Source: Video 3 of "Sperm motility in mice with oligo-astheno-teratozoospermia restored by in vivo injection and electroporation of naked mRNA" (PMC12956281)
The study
The authors inject naked mRNA into the testes of living adult mice and electroporate it, follow reporter proteins in testicular cells, and test Armc2 mRNA in Armc2 knockout mice, a model of male infertility. Sperm are then examined with a computer-assisted sperm analysis (CASA) system.

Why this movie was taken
It is the wild-type recording in a set of CASA videos that also covers Armc2 knockout mice with and without Armc2 mRNA. Sperm were released from the cauda epididymis into M2 medium for 10 min at 37 °C, then placed in an 80 µm deep chamber at 37 °C under an Olympus microscope with a Hamilton Thorne CEROS II. Single greyscale panel; sperm appear bright on a dark background, and no fluorescent marker is described for this assay. The blue rectangle and Hamilton Thorne logo are overlays. CASA acquisition was set to 60 Hz, 30 frames; how this relates to the movie's 123 frames is not stated. No clock or scale bar. The exact wild-type strain is not given in the caption.

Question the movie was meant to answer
Do sperm from the wild-type epididymis move, and if so, how many and in what manner?

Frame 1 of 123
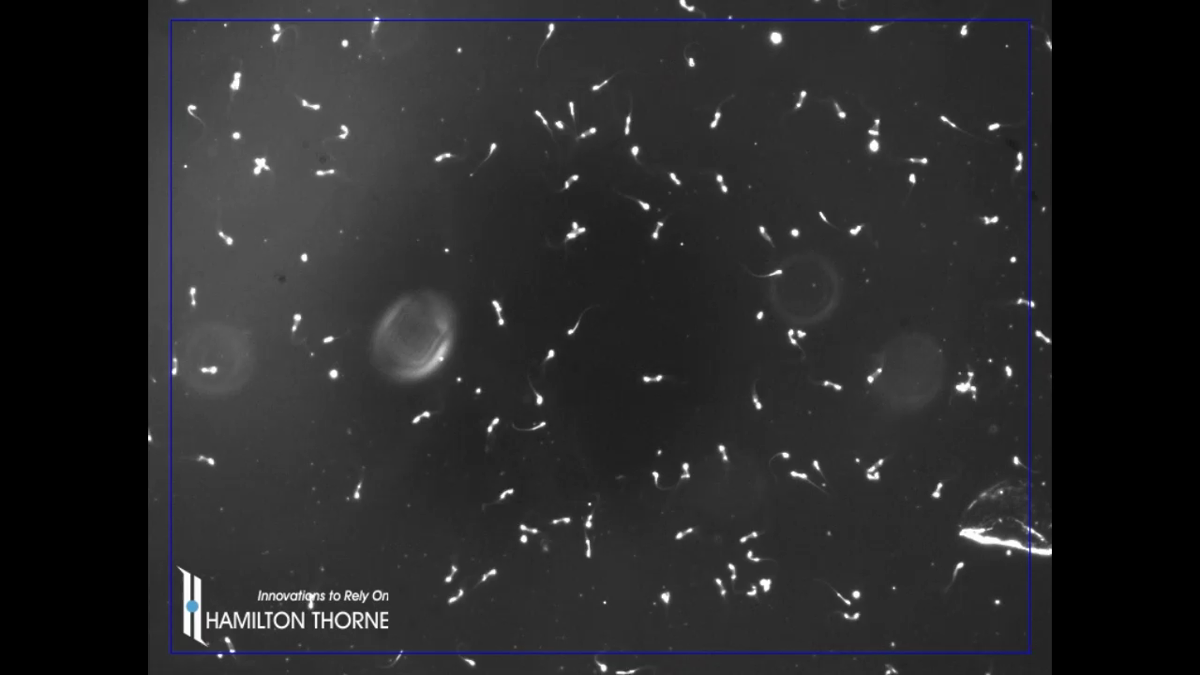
These are mature wild-type mouse sperm, each with a compact head, a mitochondria-wrapped midpiece and a long flagellum. Known work explains the engine: axonemal dyneins burn ATP to slide microtubule doublets, and radial spokes and the central pair help turn that sliding into a travelling bend. ARMC2 is needed to build this axoneme, and its loss leaves sperm with malformed, poorly moving flagella. Sperm are stored nearly quiescent in the cauda epididymis, and dilution into warm medium, with its bicarbonate and calcium, normally activates beating. This recording therefore sets the reference for what an intact axoneme achieves.

Roughly a hundred sperm lie dispersed and randomly oriented, most of them single, with a few small clusters where heads or tails may be touching. Heads and proximal flagella scatter light strongly, while the thin distal tails are faint or lost, so short-looking cells need not have short flagella. Many cells look like dumbbells; the second bright spot is probably a bent midpiece or a retained cytoplasmic droplet. Several tails are curved or hooked, which fits a beat caught mid-cycle but equally a stiff, bent, immotile flagellum. Rounder bright bodies may be detached heads, other cells or debris. One frame cannot show who is swimming; displacement and changing tail shape will.

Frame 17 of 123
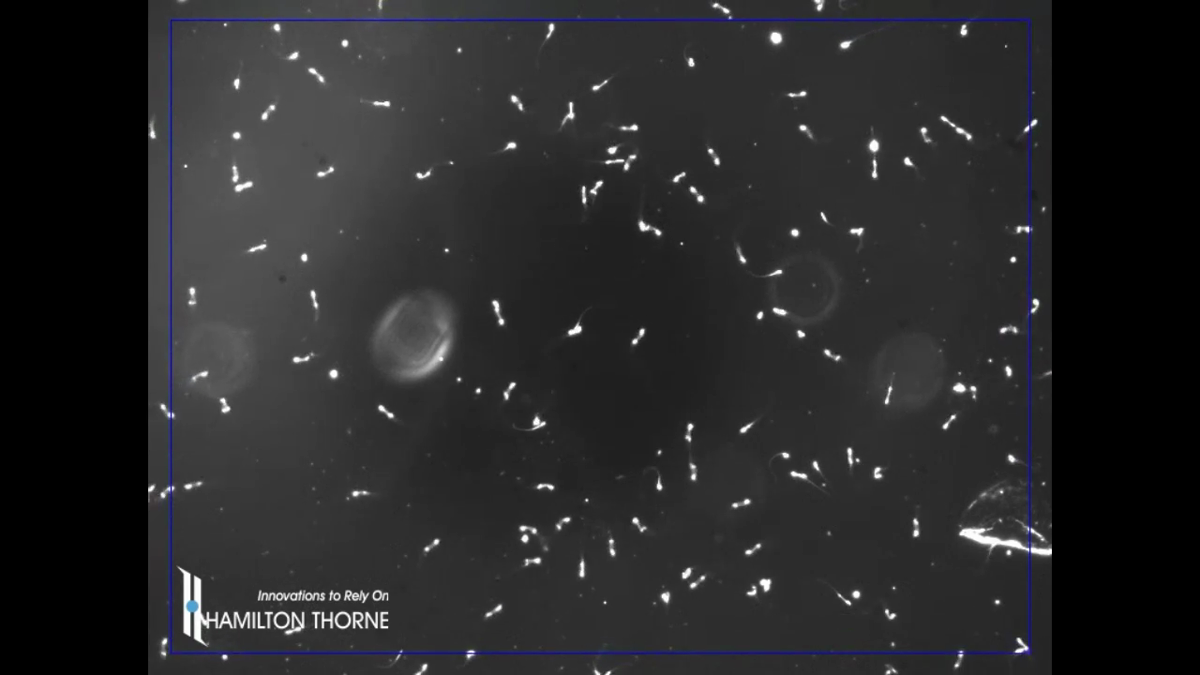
Many of these wild-type sperm are swimming under their own power. Single cells typically end about three head-to-second-spot spacings from where they began, roughly two thirds of a sperm length, and reorient in different directions, while round bodies and still sperm among them hold position, which rules out bulk flow. Their axonemes must therefore be producing coordinated bends with net thrust.

Much of the swimming is curved. The dumbbell-shaped cell at mid-field advances nearly a full sperm length on a clockwise arc that turns its path by about 65°; its body turns by more than this, so some of the rotation is probably yaw from the beat. The cell above the faint ring bends the other way. Curved paths fit the asymmetric beat known in mouse sperm, and the opposite turns are probably cells lying on opposite faces: in other recordings, mouse sperm that do not roll circle counterclockwise or clockwise according to which side of the head faces up (PMC4354980). Dumbbell cells swim, so that shape does not mark dead sperm.

A minority stay put with an unchanged curved tail, including the cell at the ring's edge, so those flagella are probably immotile. Several apparent clusters came apart, so they were mostly crossings rather than adhesion.

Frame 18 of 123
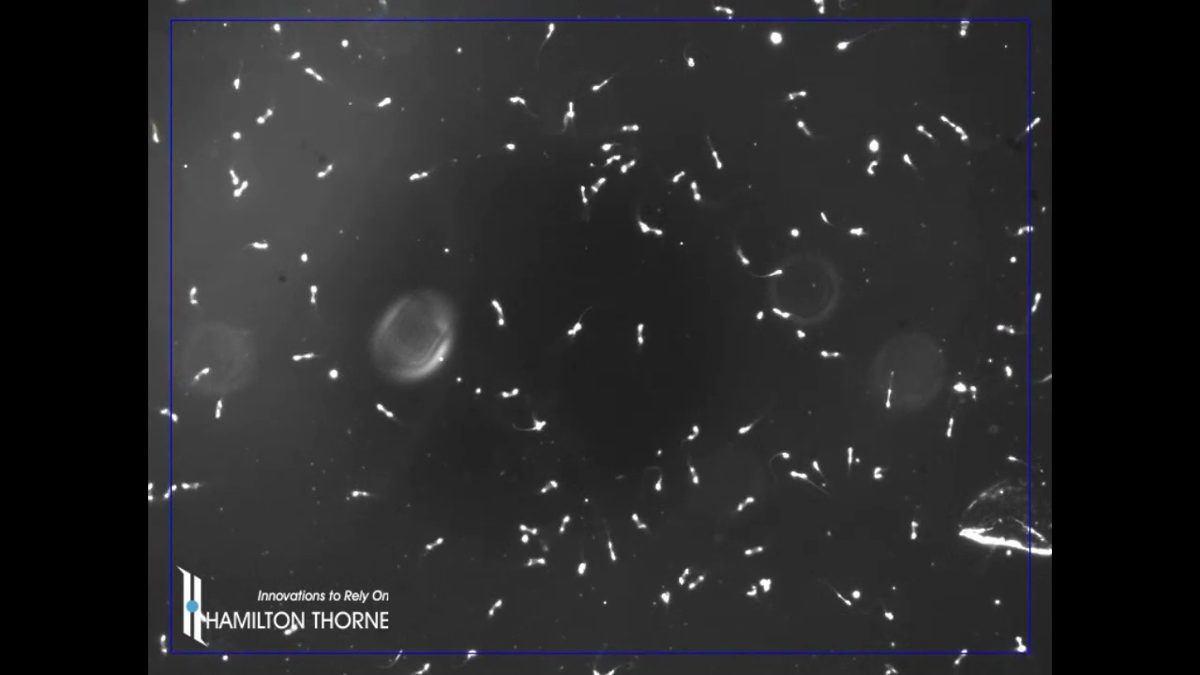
Over a single frame, the motile sperm mostly flex and swing rather than advance, so this interval probably captures part of a flagellar beat. The mid-field dumbbell cell pivots by roughly 35° with little net displacement. A cell below and to the right of the large bright ring swings from steep to nearly level, and a hooked cell above that ring straightens while one below mid-field bends. As dynein activity probably alternates between opposite sides of the axoneme, bends travel along the tail and the head yaws in reaction; forward progress builds up over many such swings.

The mid-field cell's pivot is counterclockwise, against its clockwise arc, as expected if beat-driven yaw is superimposed on a curved path.

Dumbbell spots persist at similar spacing in several cells as they pivot or flex, which favours a fixed feature such as a droplet over a passing bend. The curved cell at the faint ring's edge stays unchanged, still consistent with an immotile flagellum.

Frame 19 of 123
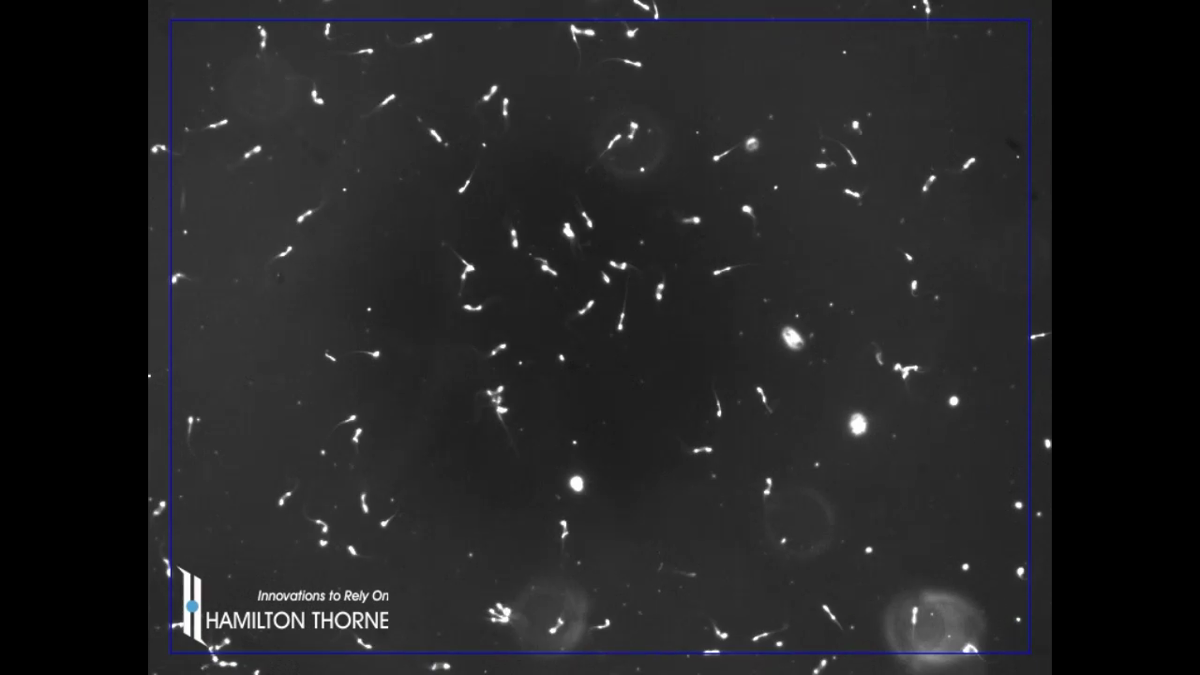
The recording has moved to another field of wild-type sperm, so this change says nothing about swimming. Even the immotile cells and round bodies are replaced all at once, while small dark specks in the optics stay put. The cells followed so far cannot be traced further, and motility here has to be judged afresh.

As a second sample, this population looks similar: dozens of mostly single, randomly oriented sperm, with trailing tails that are straight in some and curved or hooked in others. That mix fits axonemes caught at different beat phases, but a still view cannot separate beating from stiff flagella.

The dumbbell form recurs, and in one U-shaped cell the link between its two bright spots is itself curved. The second spot therefore probably sits along a flexible midpiece, as expected for a cytoplasmic droplet retained near its far end. A few tight groups may be adhering sperm, or merely crossings like those that separated earlier.

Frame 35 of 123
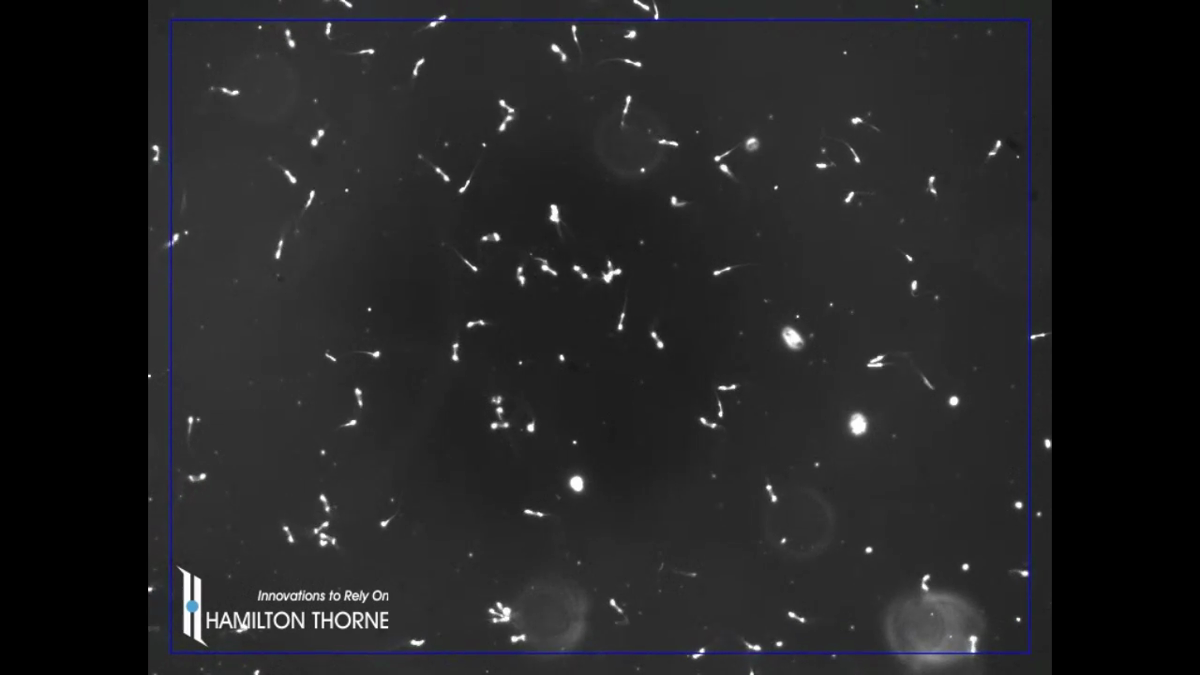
More than half of the sperm in this second field are swimming too, so the motility seen in the first field is not confined to one patch. A sperm below the small upper ring swings its head from side to side while progressing steadily by several times its head-to-droplet spacing. That fits bends alternating across the axoneme, with their net thrust adding up. A neighbour to the upper right of it instead turns counterclockwise by about 180° on a tight loop, ending only about two such spacings from its start; its beat is probably strongly asymmetric, though a drag-inducing surface contact could contribute.

The immotile cells are clearer here and make up about a third of the sperm. Several with straight or curved tails hold position and shape, including one joined to a round body. A motile cell crosses one of them and swims away, leaving it unmoved.

Groupings differ: the crowded group left of centre loosens, another forms near mid-field as swimmers converge, and the star-shaped group beside the lower blurred disc persists, probably through adhesion.

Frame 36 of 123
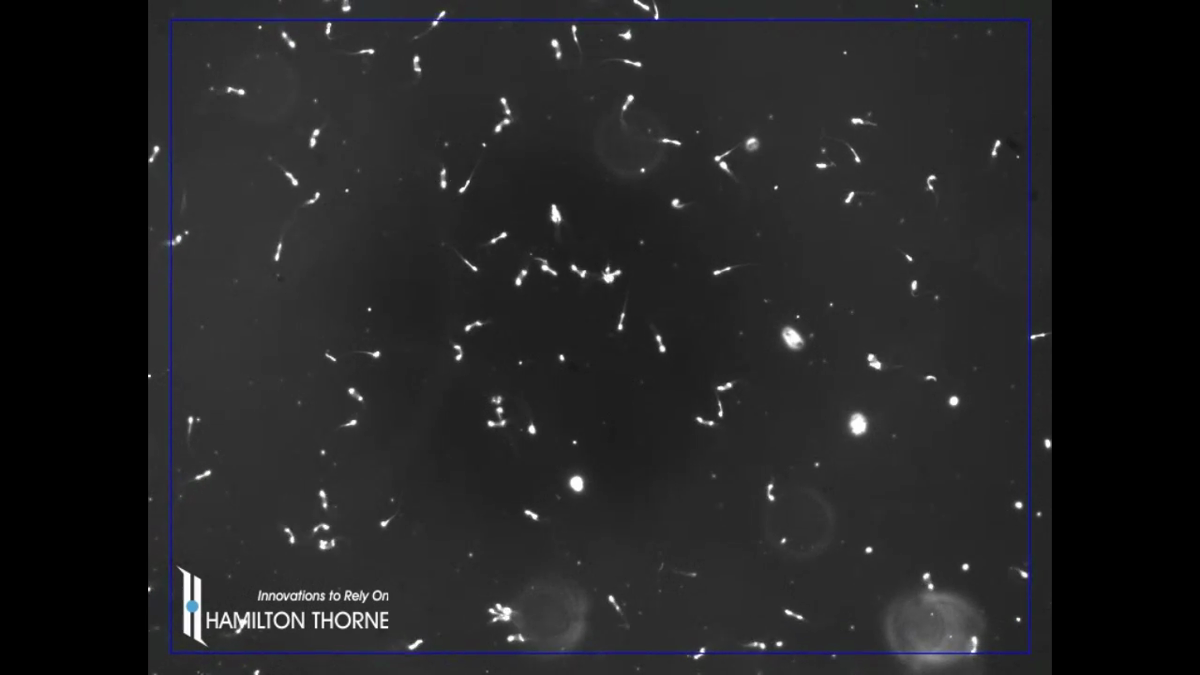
Within one frame, the motile sperm mainly bend, straighten and pivot, with little net advance, so this field repeats the earlier single-step pattern of a sampled flagellar beat. Neighbouring cells do different things at once. A dumbbell cell left of centre curls into a C, while one above it swings from diagonal to nearly vertical beside an unmoved, straight-tailed sperm. Another, just above the mid-field row, pivots and shifts forward slightly. This lack of synchrony suggests that each axoneme keeps its own rhythm, set by its own dyneins rather than by shared flow. The unknown frame interval prevents an estimate of beat frequency.

In the C-shaped cell, the midpiece bends between the two bright spots and brings them closer, which supports a droplet carried along a flexible midpiece. The sperm joined to the round body and the star-shaped group stay almost unchanged, so their immobility or adhesion still looks likely.

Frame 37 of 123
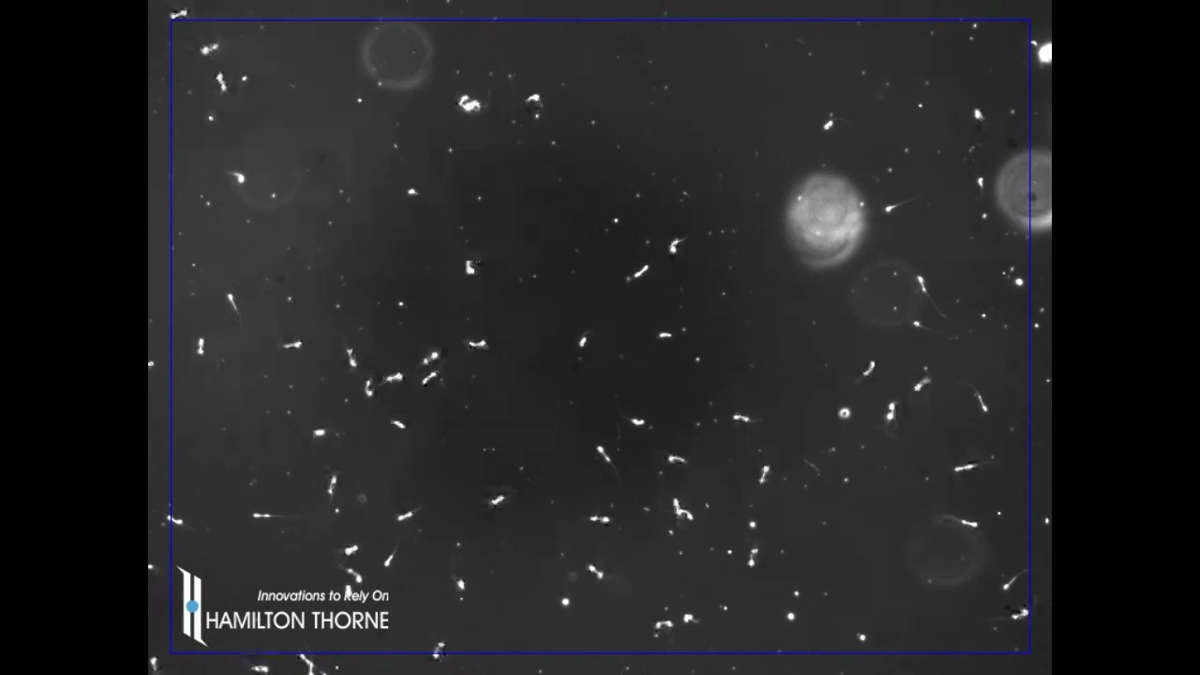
The recording has moved to a third field of wild-type sperm, so no swimming can be read from this step. The star-shaped group and the sperm joined to the round body, which had stayed put, vanish along with the swimmers, while a dark speck in the optics stays in place.

Sperm look somewhat sparser here, and more of them lie in the lower half. That is probably uneven settling or dispersal of the sample and says nothing about axoneme function. Most are again single and randomly oriented, with the dumbbell form common, so the probable droplet-bearing midpiece recurs across all three fields.

Several cells show extended tails, including one beside the large blurred disc and two at the neighbouring faint ring. These may be stiff flagella or beats caught nearly straight. Many others look short and ragged, but compression blurs their outlines, so they need not have truncated flagella. The loose group left of centre could be adhesion or crossing; later displacement should distinguish them.

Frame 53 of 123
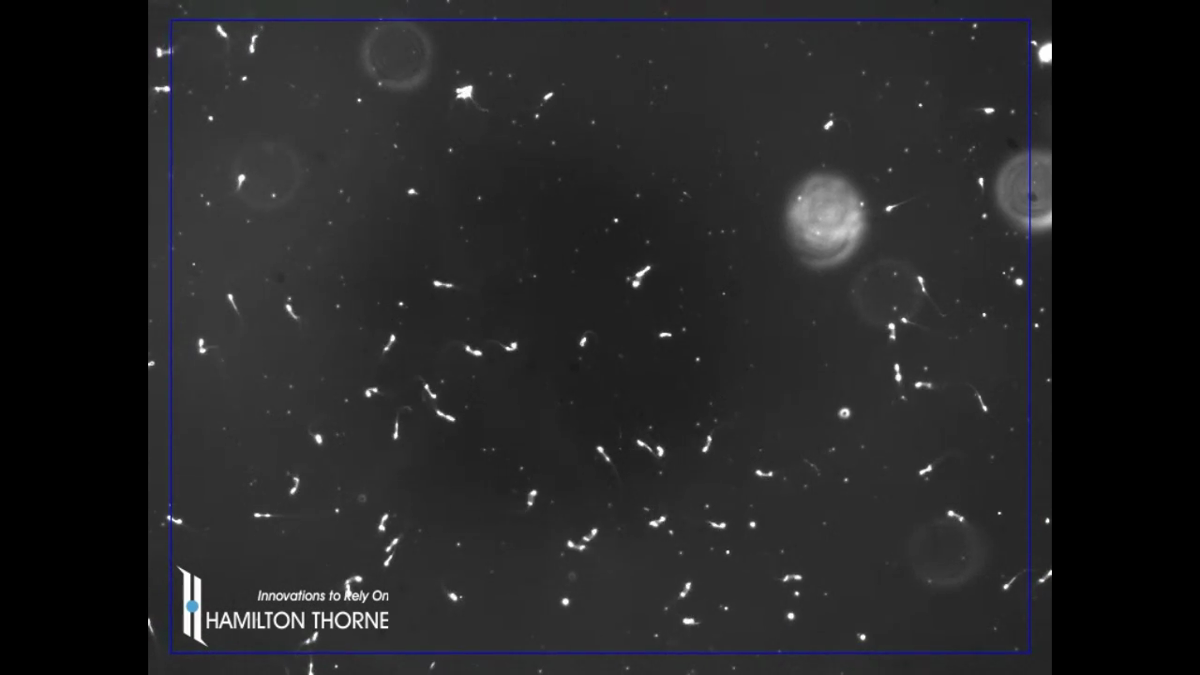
Just over half of the sperm in this third field swim, so active axonemes recur across the sample. A dumbbell cell below mid-field repeatedly changes angle yet advances by about three times its head-to-droplet spacing, as expected if alternating dynein activity rocks the head while successive bends add thrust. M2 contains little bicarbonate and 10 min is short for capacitation, so this is probably activated rather than hyperactivated beating.

About two dozen sperm keep the same position and tail shape throughout, more than a third of this field, including the straight-tailed cell beside the large disc and the upper one at the neighbouring ring. This favours stiff flagella over beats caught mid-cycle. One swimmer slides along a stationary sperm above mid-field without dragging it away.

The loose group left of centre disperses, so it was mostly crossings. The compact clump near the top instead stays together while drifting slightly and changing outline, probably adhering sperm moved by a still-beating tail.

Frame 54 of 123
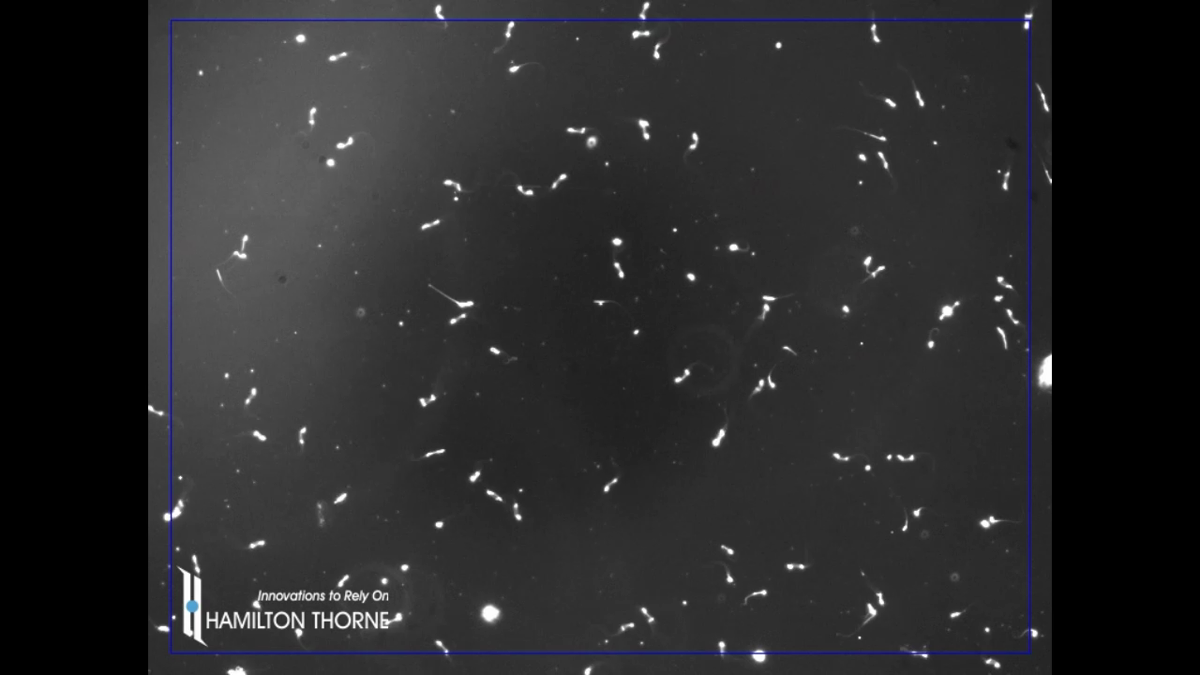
The recording has moved to a fourth field of wild-type sperm, so this step says nothing about swimming. The straight-tailed immotile cells and the adhering clump vanish together with the swimmers, while dark specks in the optics stay put. The clump's drift can no longer be followed.

Sperm here are spread more evenly than in the third field, which supports reading that field's crowded lower half as uneven settling. Most are again single and randomly oriented, and the dumbbell form recurs, consistent with droplets often being retained on the midpiece.

Several cells make useful tests of axoneme function. One right of centre has its tail hooked back beside a bright round body that itself has a projection on either side, perhaps a sperm stuck to or overlapping another cell. Left of centre, a long straight shaft meets a sperm head, and a straight-tailed cell lies toward the upper right. Each could be stiff or caught mid-beat; if tail shape and position persist, immotility becomes more likely.

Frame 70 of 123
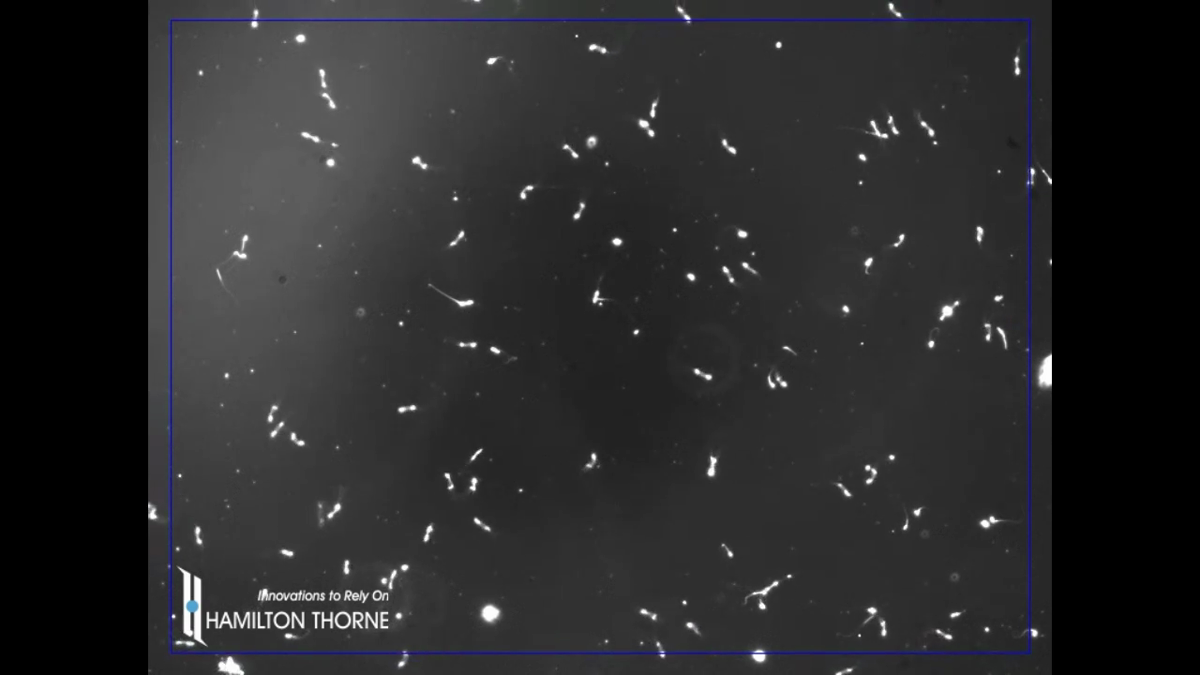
About two thirds of the sperm in this fourth field are active, and neighbouring cells turn their axonemal power into different kinds of movement. The dumbbell cell at the faint ring rotates counterclockwise by roughly 110° while advancing only about two head-to-droplet spacings, less than half a sperm length. The cell beneath the straight shaft also swings counterclockwise and leaves it. Of the close pair above mid-field, one turns clockwise through about a half circle as it travels away. This again fits an asymmetric beat, with the direction of turning probably depending on which face of the cell is up. Its partner bends and pivots in place, so its flagellum works but gives little progress, perhaps because the cell is tethered to the glass.

The test cells keep their tail shape and position: the shaft with its head, the hooked tail beside the round body, and the straight-tailed upper-right cell. Immotility is now more likely for them. A swimmer reaches the small still sperm near mid-field and remains overlapping it, which could be contact or a crossing in depth.

